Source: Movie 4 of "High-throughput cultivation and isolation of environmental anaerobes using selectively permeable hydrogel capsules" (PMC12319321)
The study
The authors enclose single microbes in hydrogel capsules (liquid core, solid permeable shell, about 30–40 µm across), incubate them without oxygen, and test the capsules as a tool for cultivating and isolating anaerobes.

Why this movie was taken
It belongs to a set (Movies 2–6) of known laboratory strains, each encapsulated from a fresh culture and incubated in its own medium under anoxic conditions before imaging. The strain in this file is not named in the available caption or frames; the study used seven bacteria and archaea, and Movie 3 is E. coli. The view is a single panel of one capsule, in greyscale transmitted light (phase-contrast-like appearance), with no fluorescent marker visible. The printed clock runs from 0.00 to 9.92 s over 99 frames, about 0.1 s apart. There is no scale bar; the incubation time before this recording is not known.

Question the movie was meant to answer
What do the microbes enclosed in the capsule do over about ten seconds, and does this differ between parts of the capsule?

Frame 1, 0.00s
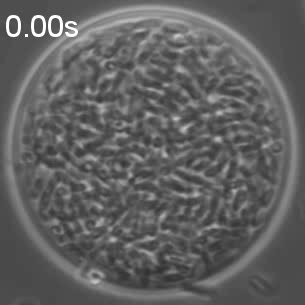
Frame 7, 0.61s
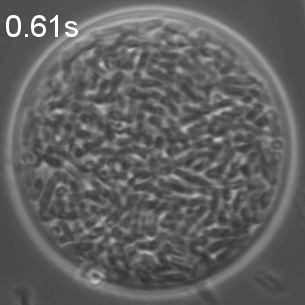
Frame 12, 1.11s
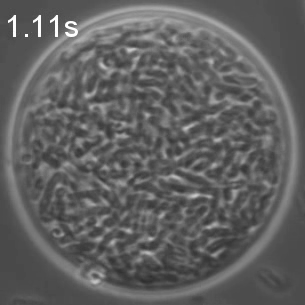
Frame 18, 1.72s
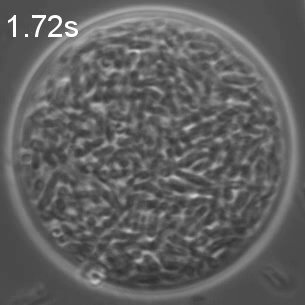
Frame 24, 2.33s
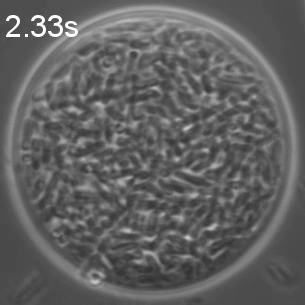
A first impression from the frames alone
Rods turn over fastest along the upper margin while the centre stays calm, and the pattern is lopsided. Seen and measured in the notes: after one second the rod arrangement correlates about 0.8 with itself at the centre and about 0.5 near the shell. The upper left, top and upper right lose their arrangement fastest and the lower right most slowly. A purely radial cause, such as central crowding or nutrient depletion, would not by itself favour the upper half. Inference: local cell density, activity or adhesion may differ around the core, so an apparently uniform microcolony could hold fluid and nearly jammed phases side by side. A tilted or off-centre focal plane is the main optical alternative.

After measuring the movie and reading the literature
Packed capsule calmest just below its centre
In one tightly packed capsule of Paraclostridium bifermentans, rods just below the centre barely move for ten seconds while rods along the upper edge keep rearranging, but one capsule in one focal plane cannot tell us why.

What cannot be tested comes first. This is one capsule in one focal plane, without a density map, focal series, rotation or killed cells. No cause can be established, and 0 of 4 other movies opened has a packed core in which to look for a repeat.

The capsule holds Paraclostridium bifermentans EML after 24 h, so full that rods touch throughout the image. The first reader's measurement holds. One-second self-correlation is 0.74-0.80 in the inner 60 pixels and about 0.5 near the shell; in the outer ring it runs from 0.39-0.46 in the upper sectors to 0.74 at lower right. Displacement agrees: 61 of 62 upper outer windows are faster than the median lower one (overlapping windows).

The description needs one change. The calmest place lies about a third of a radius below the centre: all 24 windows with correlation above 0.85 are in the lower half. Distance from that one point describes the map as well as radius and height together (72% against 69%), though the point was picked from the map. It is a broad gradient rather than a sharp patch, since the height trend survives removal of the region. Calm rods keep their places for seconds.

Outer motion grows as lag to the power 1.7; the same tracker returns about 1 for synthetic diffusion and 2 for persistent motion. This fits the authors' view that movement shows living cells, without proving swimming. The almost static Movie 5 reads above 0.99 everywhere, so the method does not manufacture a gradient.

Several measurements count against a strong reading. Under the broader null, a one-sidedness this large arises by chance 11% of the time. The fast side shares its axis with a brightness gradient and a broader, double shell ring, as a tilted section might give. Brightness matching leaves the difference in place (1.93 against 1.20 px/s), but does not match depth. Removing the static image narrows the regional differences. Only 41 of 57 central windows are slower than the lower margin's median.

Uneven slowing of a crowded, moving population is the best account, at about 50%; optical sampling is the main rival, at about 30%. 'Jammed' is inference. The paper passages, captions and figures viewed report no regional motion. Patchy arrest of crowded motile E. coli in similar-width 2D wells is published (PMC11238424), and calm cores with motile rims are known in oxygen-limited droplets (PMC12541401). What is left is a modest single 3D example.

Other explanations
1. Tilted or off-centre optical section (about 30%). FOR: brighter, broader, double shell ring at the top; brightness dipoles of core (94 deg) and shell (85 deg) lie along the mobility dipole (105 deg); within the upper half brighter windows are faster (rho 0.50). The plane could cut settled or wall-attached cells in one place and bulk cells in another. AGAINST: similar contrast and fineness; the difference survives brightness matching; the brightness-speed relation reverses in the lower half (-0.35) and is -0.29 and -0.07 within the top and bottom outer windows. Matching brightness does not exclude a difference in depth.
2. Still, out-of-focus cells overlaid on moving ones (about 10%). FOR: with the 10 s mean removed, 1 s correlations come closer together (0.16-0.25 upper sectors, 0.28 right, 0.36 centre, 0.44 lower right, 0.47 calm zone). That subtraction itself shortens correlations. AGAINST: an ordering remains and calm rods look in focus.
3. A chance slow domain with no preferred axis: compatible with the best explanation and not excluded.
4. Nutrient or oxygen gradient (about 5%): would need an asymmetric supply; not tested.
5. Drift or codec artefact (<5%): no shell shift; the static movie reads as static.

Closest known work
PMC11238424 (passages opened), 'Emergence of bacterial glass', the nearest: motile E. coli growing in wells about 70 um wide arrest as density rises, heterogeneously, seen by intensity differences. Same: growth-filled compartment, patchy slowing, similar method. Differs: quasi-2D, density measured, E. coli. Left as new: one 3D hydrogel capsule of an anaerobically grown Gram-positive rod with an off-centre slow region lasting 10 s.
PMC12541401 (passages opened): immotile core and motile shell from oxygen depletion in quasi-2D millimetre droplets. Same: calm interior, mobile rim. Differs: scale, and an established oxygen cause.
Not opened, abstracts in search only: PMC5349610 (differential variance analysis); PMC13490374 (dense motile bacteria in phase-separated droplets).

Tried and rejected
Purely radial pattern: rejected; the slow region is off-centre. Sharp-edged patch producing both effects: not supported; the height trend persists after excluding 80 px around it. Brightness alone: not sufficient. Sharpness or contrast: no matching difference. Free Brownian motion: not favoured after a synthetic control, codec smoothing aside. Single steady vortex: not seen. Drift and duplicate frames: no one-sided effect seen. A microscope-fixed fast upper half: Movie 3 is the opposite, but its aggregate makes that weak evidence.

